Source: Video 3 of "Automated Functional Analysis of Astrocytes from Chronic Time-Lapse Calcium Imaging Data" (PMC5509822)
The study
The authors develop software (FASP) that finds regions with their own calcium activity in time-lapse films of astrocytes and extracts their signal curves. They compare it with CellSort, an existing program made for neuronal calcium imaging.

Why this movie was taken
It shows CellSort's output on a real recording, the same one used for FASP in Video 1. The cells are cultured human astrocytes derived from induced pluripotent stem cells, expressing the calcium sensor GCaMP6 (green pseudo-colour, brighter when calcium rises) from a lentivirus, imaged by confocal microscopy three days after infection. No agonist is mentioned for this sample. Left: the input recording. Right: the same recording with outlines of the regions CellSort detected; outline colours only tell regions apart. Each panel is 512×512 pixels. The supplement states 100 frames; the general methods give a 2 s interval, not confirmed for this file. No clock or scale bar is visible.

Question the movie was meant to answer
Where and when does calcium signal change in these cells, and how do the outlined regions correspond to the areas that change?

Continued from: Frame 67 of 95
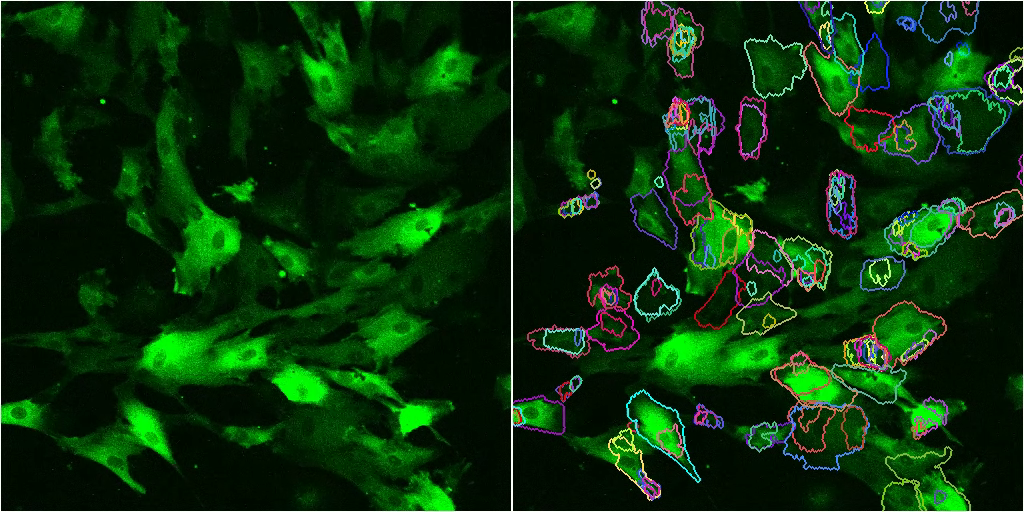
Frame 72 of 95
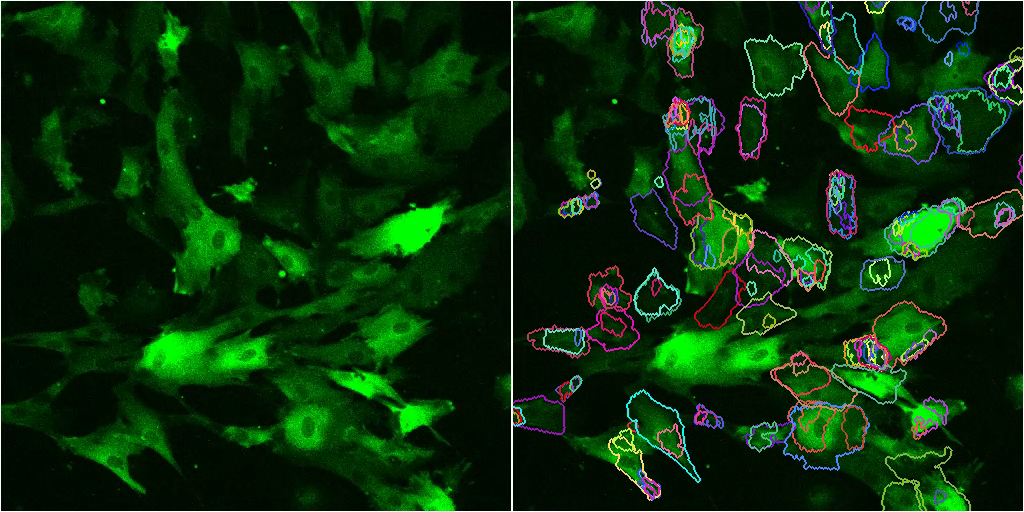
The astrocytes pass from one set of releasing cells to another, and a travelling wave seen once before begins again. As the leftmost cluster cell clears by frame 71, calcium rises in the cell below it, first on the side of the nucleus facing that neighbour, then encircling it by 72. The same origin and order appeared near frames 34–35, supporting a preferred ER release site. The neighbour may supply the trigger through gap junctions or ATP, but I noted no such response after its events near 43 and 55, so any link is not one-to-one. CellSort's subdivisions again cut through this single spreading rise.

The large right spindle cell rises from its upper end at 67–68 and stays near saturation from 69, keeping its cycle of about thirteen frames. The triangular cell starts again at 72, eleven frames after its last event. The lower-left spindle and left-edge cells clear, while a small cell above the elongated one brightens over 71–72 inside nested outlines. It has been firing at about the same times as the triangular cell although far from it, so near-synchrony here does not require contact.

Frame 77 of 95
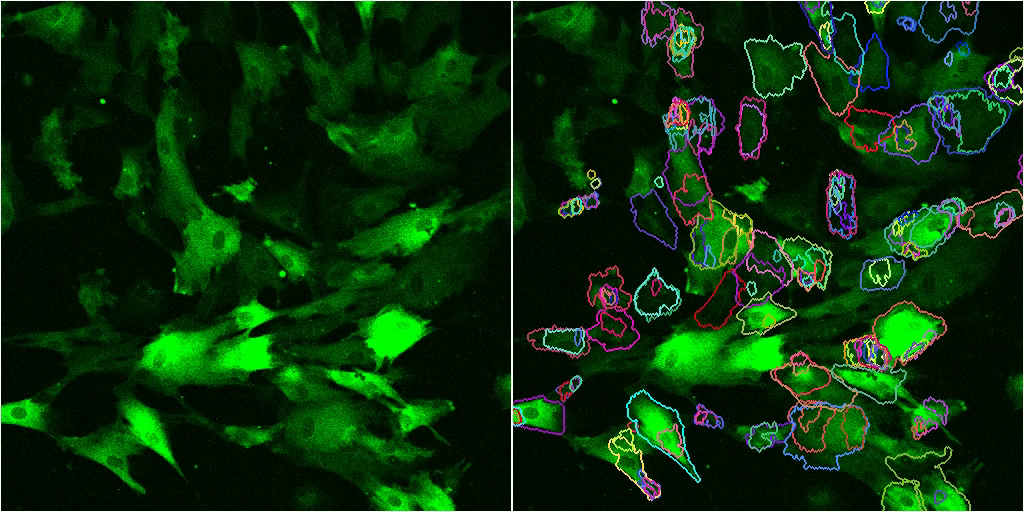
The astrocytes repeat familiar release patterns, but one member of the unoutlined pair now clearly joins in. Its right-hand cell, creeping up since about frame 70, brightens strongly from its far end around 75, and the glare hides its nucleus by 77. Its high resting signal therefore coexists with responsive calcium stores, and its dimming at the start of the movie was probably the end of an earlier rise. CellSort misses this event. The cell above it ignites from spots beside its nucleus at 76, fifteen frames after its last start, its longest interval so far, so ATP or contact could link them, or they could coincide.

In the cluster, the triangular cell saturates by 73. The upper cell then releases from its lower edge at 74, and calcium crosses past its nucleus by 76–77, as a regenerative ER wave would. The leftmost cell starts at its upper end at 77, about six frames after the triangular cell, the first time the lag has not widened; that modestly favours a fixed delay. Below it, the nuclear wave moves to the far side by 75 and fades, repeating its earlier route. The lower-left spindle cell refires at 76 together with the left-edge cell, ten frames after its last rise.

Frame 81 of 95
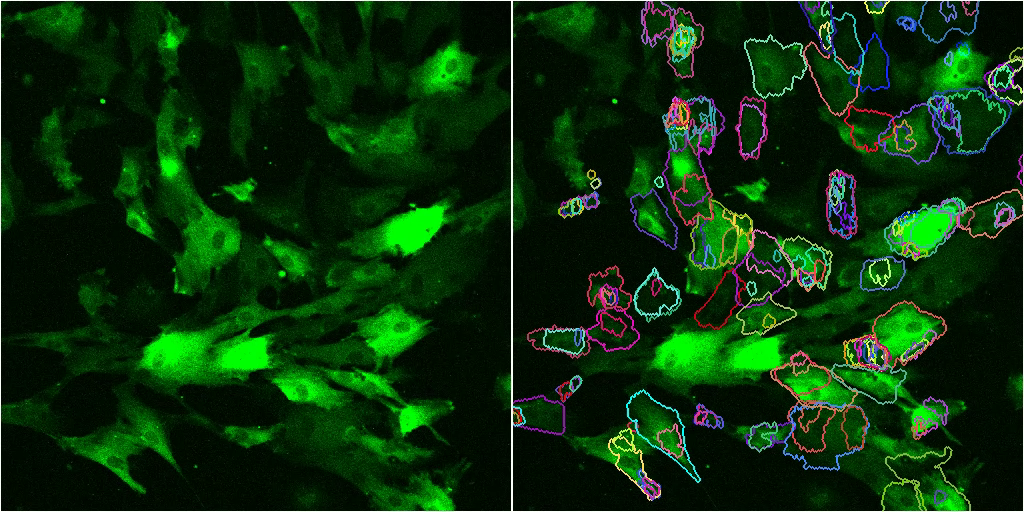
The astrocytes hand release on again, with several cells keeping both their timing and their starting sites. In the leftmost cluster cell, calcium spreads from its upper end past the nucleus over frames 77–79 and eases by 81. Its starts near 43, 55, 66 and 77 suggest a store-refilling cycle of eleven to twelve frames. The cell at the triangular cell's far end rises again from 78–79, but only after the triangular cell has cleared; near 62 it began while the triangular cell was saturated. That variable delay weakens the case for direct recruitment. The large right spindle cell ignites from its upper end at 79–80 and saturates by 81, on its usual cycle. The cell above the unoutlined pair clears, while the pair's right-hand member stays near saturation.

At 81, calcium jumps in a small patch just below the nucleus of the elongated cell, and also in the cells on either side of it, while the central cell stays unchanged. CellSort's outlines enclose these sites, but give the flaring topmost upper-right cell only fragments.

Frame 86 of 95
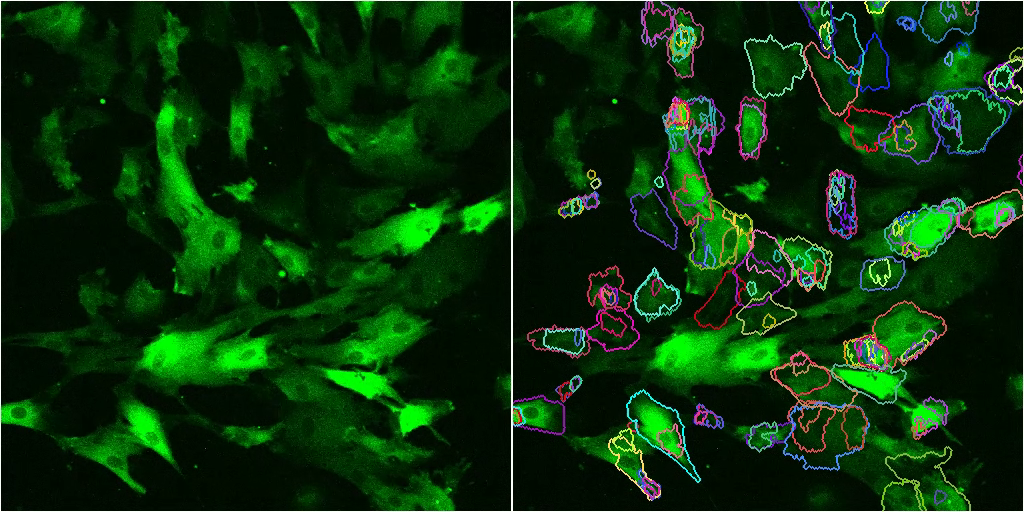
Calcium in the elongated cell above the central one now shows itself as a travelling wave. The patch seen at 81 was its origin: from just below the cell's nucleus, calcium advances toward the central cell, nearly saturating the lower half by 83–84, and reaches the cell's end at 85–86 while the origin dims. ER release probably recruits neighbouring sites and then inactivates. The wave stops where the central cell begins, as a cell border would make it. At 86 the upper end lights separately, on the other side of the nucleus, which stays dimmer between the two sites, so this is probably a second release site rather than the same front. CellSort's outlines cut these events into segments.

The triangular cell restarts at 83 and the lower-left spindle cell at 85, keeping their eleven- and ten-frame cycles. As the large right spindle cell eases, the cell at its far end fires again, from its side away from the contact as before; ATP or IP3 could trigger that site, whereas calcium simply crossing the contact is less likely. The unoutlined pair's right-hand member clears enough to reveal its nucleus, confirming a transient rise that CellSort missed.

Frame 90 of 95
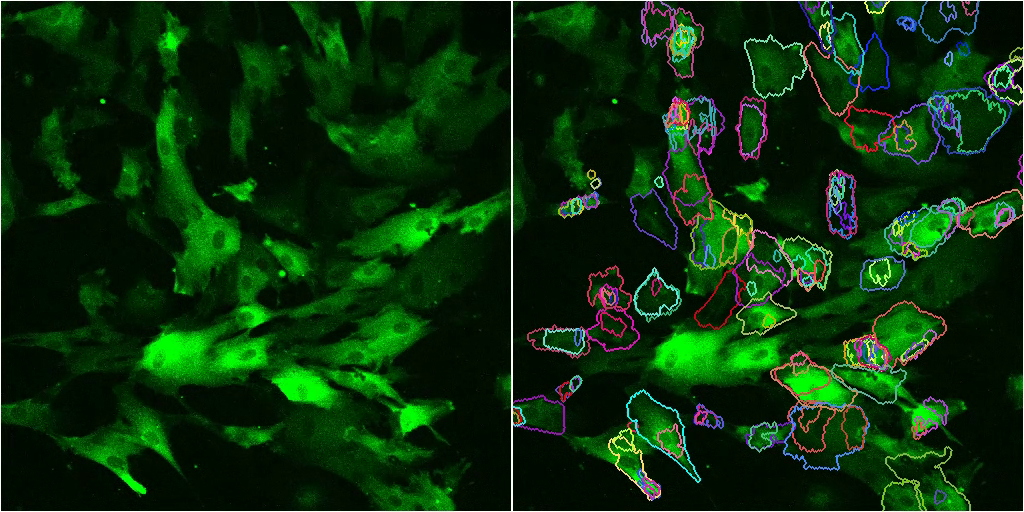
The astrocytes hand calcium release on in a familiar order. As the triangular cell clears, its leftmost neighbour ignites at its usual upper end at frame 88 and is nearly saturated past the nucleus by 90. The lag is five to six frames, as in the last two rounds, after widening earlier, which fits similar store-refilling rhythms, perhaps weakly coupled. CellSort again divides this single spreading rise.

In the lower of the two dim cells beside the central one, calcium appears on one side of the nucleus at 86, rings it at 87, fills the body by 88–89 and eases at 90; the upper dim cell brightens only weakly. Only then does the cell above the unoutlined pair ignite beside its nucleus, thirteen to fourteen frames after its last start and close to CellSort's inner outline. Near frame 50 the order was reversed, so neither cell is a fixed leader.

The lower-left spindle, left-edge and right-hand cells clear, and the elongated cell's signal fades at its upper end. A process tip beside the lower-left spindle cell brightens, probably local release.

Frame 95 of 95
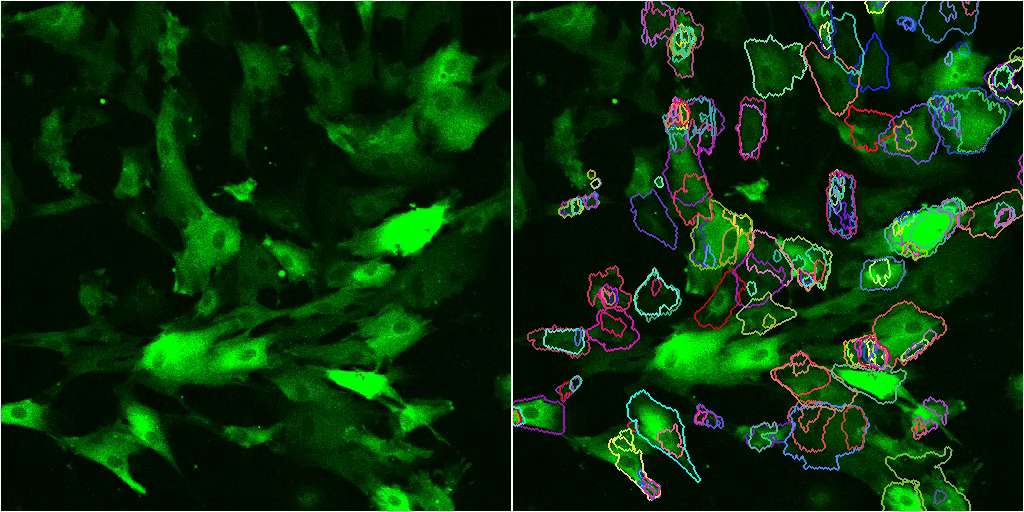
The astrocytes are still keeping their individual clocks as the movie ends. The triangular cell brightens from its broad end at frame 94 and saturates by 95, eleven frames after its last start, while its leftmost neighbour has been clearing since 91. The lower-left spindle cell refires from its upper end at 95, on its cycle of nine to ten frames, again together with the left-edge cell. Such steadiness fits repeated ER refilling and IP3-receptor recovery, with periods of roughly 19–22 s in these cells if the 2 s interval applies.

In the large right spindle cell, calcium rises at its upper end at 92 and floods most of the body by 94–95, while the cell at that end clears. In the upper right, a small patch on the left margin of the lower cell lights from 88 and lingers; the topmost cell rises over 92–94, and calcium then sweeps the lower cell past its nucleus by 94–95. The patch preceded the topmost cell near frame 42 too. The lower cell therefore has its own starting site, and the topmost cell may at most help release spread; coincidence remains possible.

CellSort encloses the triangular cell's event well, nests several outlines over the right spindle cell's single spreading rise, and leaves the topmost cell only fragments.

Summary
These astrocytes behave as self-paced calcium oscillators that are at most weakly linked. GCaMP6 reports staggered transients, probably IP3-triggered ER release reversed by pumps, with no wave sweeping the layer. Release often starts at a preferred site and fills the cell within one to three frames: the lower-left spindle cell and large right spindle cell start at their upper ends, the upper cluster cell at its lower side (frames 39–41, 74–77), and the cell above the bright pair beside its nucleus. Several cells keep their own periods: about 9.5 frames in the lower-left spindle cell (37, 47, 57, 66, 76, 85, 95), 11 in the triangular cell (39, 50, 61, 72, 83, 94), 13 in the large right spindle cell, and 13–14 in the cell above the pair, which fires fully seven times. That is roughly 19–28 s if the unconfirmed 2 s interval holds. Others differ: the central cell has large rises only near frames 3–10 and 58–66. Some calcium travels within part of a cell, as around one nucleus (34–38, 71–75) and along the lower half of the elongated cell above the central one (81–86).

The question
The movie answers this partly. Where and when calcium changes is fairly clear: in cell bodies, parts of cells and processes, asynchronously throughout. CellSort encloses the triangular cell (39, 50, 95), the lower-left spindle cell (48) and the cell above the pair well. It splits spreading events in the leftmost cluster cell (32, 90), the perinuclear wave (35–38) and the elongated cell (81–86). It fragments the topmost upper-right cell (48, 81, 95) and misses the bright pair's right-hand member (75–86). The authors' FASP outlines on the same recording (Video 1) include that member, give the topmost cell one region, and separate the elongated cell from the central one, though FASP is not an independent truth. Some CellSort subdivisions probably follow real delays or neighbouring cells. Saturation, cell overlap and the lack of a membrane marker prevent a definitive judgement.

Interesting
1. Release repeatedly starts at the same place in many cells. This could reflect clustered IP3 receptors or local IP3 production. The recurrence is clear, but not universal: the central cell started at its upper margin near frame 3 and at its left flank near 57. The mechanism is a guess. Receptor imaging, uniform IP3 uncaging and IP3-receptor block would test it.

2. The leftmost cluster cell followed its triangular neighbour by about 2.4 frames at first, a lag that widened each round to about 6 by frame 66 and then stayed there, starting at its end away from that neighbour. Slightly different periods explain the widening; the later plateau could mean weak coupling, or merely a small change of period. Likewise, the left-edge and lower-left spindle cells fell into step from frame 66, but a distant spindle cell at the top edge nearly matched them too, so similar periods alone may suffice. Ablating or stimulating the triangular cell, blocking gap junctions, or degrading ATP with apyrase would separate these.

3. The elongated cell's two ends fire separately on either side of its nucleus: the upper at 18–22 and 86–90, the lower at 81–86. Its wave stops at the central cell's border, and the central cell's own rises never enter it. Separate release sites within one cell, or two overlapping cells, could explain the two ends; confidence that it is distinct from the central cell is high, in the rest moderate. A membrane marker, z-stacks and local IP3 uncaging at both ends would tell.

